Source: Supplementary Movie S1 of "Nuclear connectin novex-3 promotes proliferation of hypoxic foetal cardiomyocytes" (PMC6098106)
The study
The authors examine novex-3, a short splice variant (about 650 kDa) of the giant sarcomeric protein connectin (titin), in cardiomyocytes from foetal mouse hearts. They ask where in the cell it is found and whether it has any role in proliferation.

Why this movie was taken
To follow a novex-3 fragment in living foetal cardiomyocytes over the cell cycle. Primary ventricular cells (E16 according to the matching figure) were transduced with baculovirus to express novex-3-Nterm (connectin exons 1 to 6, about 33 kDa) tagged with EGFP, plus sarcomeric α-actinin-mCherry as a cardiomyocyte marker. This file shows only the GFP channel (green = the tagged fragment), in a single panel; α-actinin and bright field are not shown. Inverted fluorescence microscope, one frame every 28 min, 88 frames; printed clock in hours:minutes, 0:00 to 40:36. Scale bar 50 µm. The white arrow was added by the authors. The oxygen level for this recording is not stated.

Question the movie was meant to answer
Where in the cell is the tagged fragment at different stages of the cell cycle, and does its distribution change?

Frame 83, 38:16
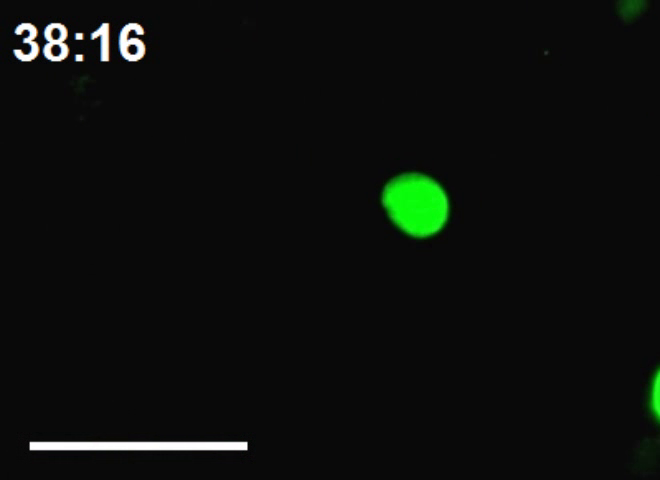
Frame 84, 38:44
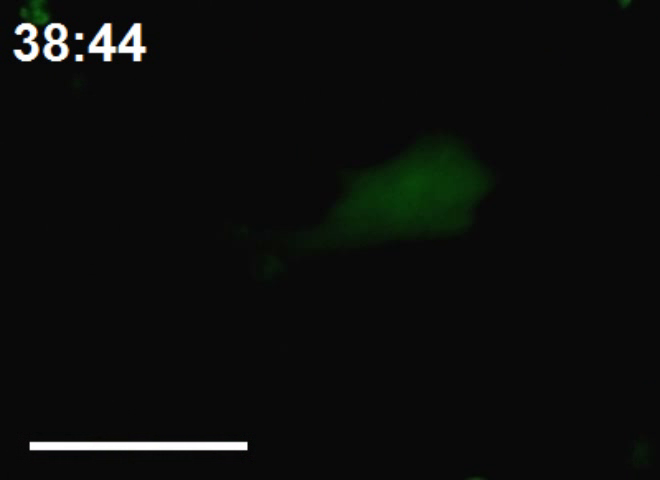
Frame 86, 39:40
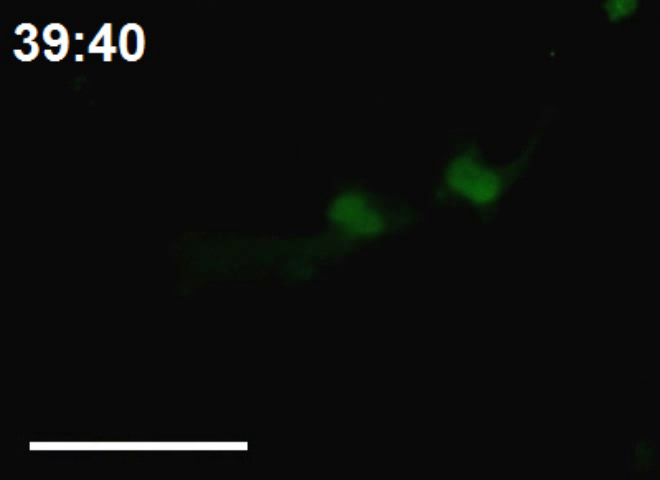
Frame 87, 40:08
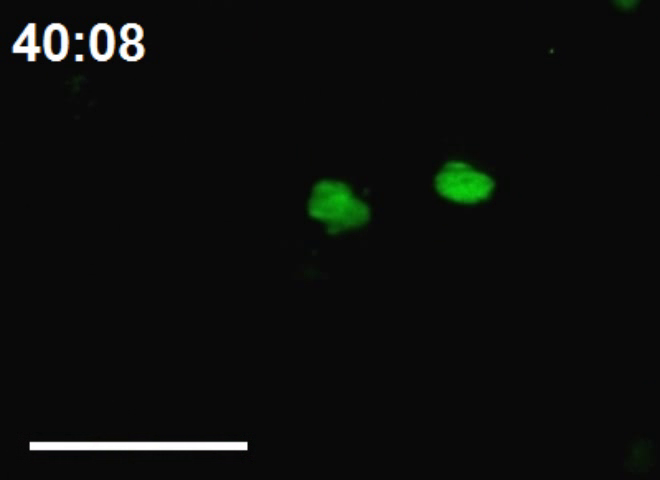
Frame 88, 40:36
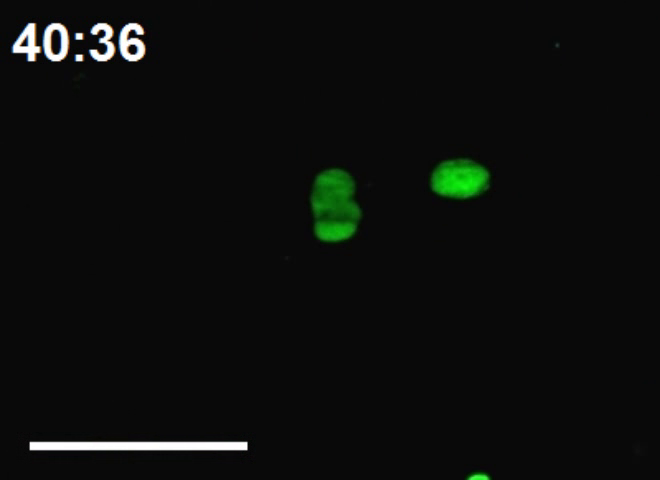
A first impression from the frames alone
A newly formed daughter nucleus is lobed and banded within about an hour of re-forming, while its sister becomes smooth. The tail-side nucleus is an oval at 39:40, lobed at 40:08, and at 40:36 elongated with a waist and a straight dark band setting off a brighter end lobe. Its sister becomes a smooth oval. The notes report an α-actinin strand along the band. Rebuilding myofibrils may deform the nucleus while its new lamina is still soft, and unequally between sisters. Lobulation from uneven chromosome decondensation or envelope reassembly is the main alternative.

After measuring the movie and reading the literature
Newborn heart-cell nucleus pinched across a muscle strand
In the one division filmed, one of two daughter nuclei of a foetal heart muscle cell was briefly lobed, with a dark band along a muscle strand, about an hour after it re-formed, and about an hour and a half later the paper's figure shows it as a smooth oval some 22 micrometres from where it was when first lobed.

One foetal cardiomyocte division was filmed, so everything here rests on one affected daughter, one sister and one banded frame. The cause could not be tested: there is no lamin or DNA marker, depth information or perturbation.

The observation holds. The tail-side nucleus is lobed at 40:08 and at 40:36 is elongated, with a waist and a bright end lobe beyond a dark band. At matched thresholds its solidity is 0.943, 0.915 or 0.871 at 40:36, against 0.975, 0.967 or 0.966 in the sister; at 40:08 the difference is small and vanishes at one threshold. The band is 32% deep. The sister's deepest line is 3%, although artificial lines drawn into it were recovered in 12 of 12 trials.

The α-actinin channel supports a mechanical cause for the band. Red rises from about 70 to 119 across it, and the strand continues to the left and right. The match is close but not exact: the red crest is usually about 1 µm to one side. A pooled test outside the nucleus was weak (66th percentile), and red from one of seven other frames reached the 90th percentile by chance.

The idea that a soft, new lamina is needed is not supported. The mother nucleus carried a similar band about 13.5-17 hours before envelope breakdown. In three of three unsaturated frames measured it was 16-26% deep, with red at the 88-93rd percentile, and it slid across the nucleus and left. Nor can rebuilding myofibrils explain the first lobes: at 40:08 no clear strand is seen, only a weak oblique line. The nucleus then sits in an α-actinin-poor pocket beside a phase-bright neighbour. Confinement, or ordinary uneven re-formation, may shape it.

Fig. 6a goes further than the movie. It shows the lobed nucleus at 1:52, labelled cytokinesis, and at 3:52 a smooth oval inside the tail body about 22 µm away, while the sister has moved about 5 µm (read by eye). GFP beyond the strand rises from 10% to 37% between the last two frames, which suggests a crossing; but it was 41% one frame earlier, so the path was not simple. I put crossing at 0.4.

The text and legend passages I read do not mention the shape; Figs 2 and 6b do not settle it. The nearest paper opened, PMC9376816, shows nuclei passing thin external obstacles by transient grooves. What is left as new is one daughter heart-cell nucleus doing something similar at an internal strand soon after division. Imaging DNA, lamin and α-actinin in three dimensions every few minutes, over many divisions and with myosin inhibition, would decide.

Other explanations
1) Uneven decondensation or envelope reassembly. For: lobes at f87 precede any clear strand; in Fig. 6b a different fixed cell in cytokinesis (n=1) also has slightly notched daughters on DAPI. Against, for f88: does not predict a straight band along α-actinin. 0.45 for part of the f87 shape.
2) Micronucleus or unequal chromosome masses. Against: GFP continues through the band, and it is a single oval later. No DNA marker in the movie. 0.07.
3) Rebuilt myofibrils on a specially soft new nucleus (first reader). For: strand and band coincide, striations visible at f88. Against: the mother nucleus grooved in interphase; the sister has striated α-actinin around it but is smooth; f87 lobes come first. Timing of rebuilding cannot be read: red striation contrast is equally low in interphase frames 47, 52, 80-82. 0.15 for the soft-lamina part.
4) Squeezing by the phase-bright neighbour touching the upper-left lobe in f87-88. May act with the strand. 0.3.
5) Optical effect. Shadowing of GFP by an overlying strand cannot be excluded for the darkness, but does not explain the waist; the sister is sharp in the same frame. 0.12.

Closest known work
Nearest, PMC9376816 (opened): nuclei pass slender posts and collagen fibres by transient deep grooves, keeping their overall shape through lamin A/C. Same: transient narrow groove, smooth shape afterwards. Left as new: a strand inside the cell rather than an external obstacle, in a cardiomyocyte nucleus within about an hour of re-forming (n=1).
PMC5730574 (opened): actin-cap fibres mark lamin A/C in stretched fibroblasts; not post-mitotic.
PMC4467976 (opened): sarcomere disassembly and reassembly from the cell margin in late telophase; no nuclear indentation in the passages read.
PMC12611788 (opened): sarcomere strain couples to nuclear strain in adult cardiomyocytes.
PMC10308086 (opened): geometric model of nuclear shape, including indented nuclei.
PMC11178842 (opened by keyword): novex-3 knockout nuclear stiffness; no lobing passage found.
PMC13761373 (abstract only): nuclear blebs within 12 h of mitosis; a different shape.

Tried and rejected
Whole-nucleus GFP/α-actinin correlation: null at f88 (r=0.09, null -0.38 to 0.48) and inside the null for the visible bands of frames 48-50 (-0.32, -0.28, -0.06), so it cannot detect a single line and its null does not count.
Oriented-line test: misses the band at frames 53-55, near the nuclear edge, where much of the nucleus is saturated. Smooth interphase frames 60, 70, 76, 83 (0-5%) have 1,773-2,054 saturated pixels, so I drop them as negatives; the unsaturated sister, with injected lines recovered in 12 of 12, replaces them.
First report said the mother was banded 16-19 h before mitosis; the clock gives about 13.5-17 h. Corrected.
A check printed nothing and was rerun as a check. Drift f87-88 at most about 3 px in y; one region for f86-88 failed to register. Searches: ten, none found a post-mitotic cardiomyocyte nucleus grooved by a strand.

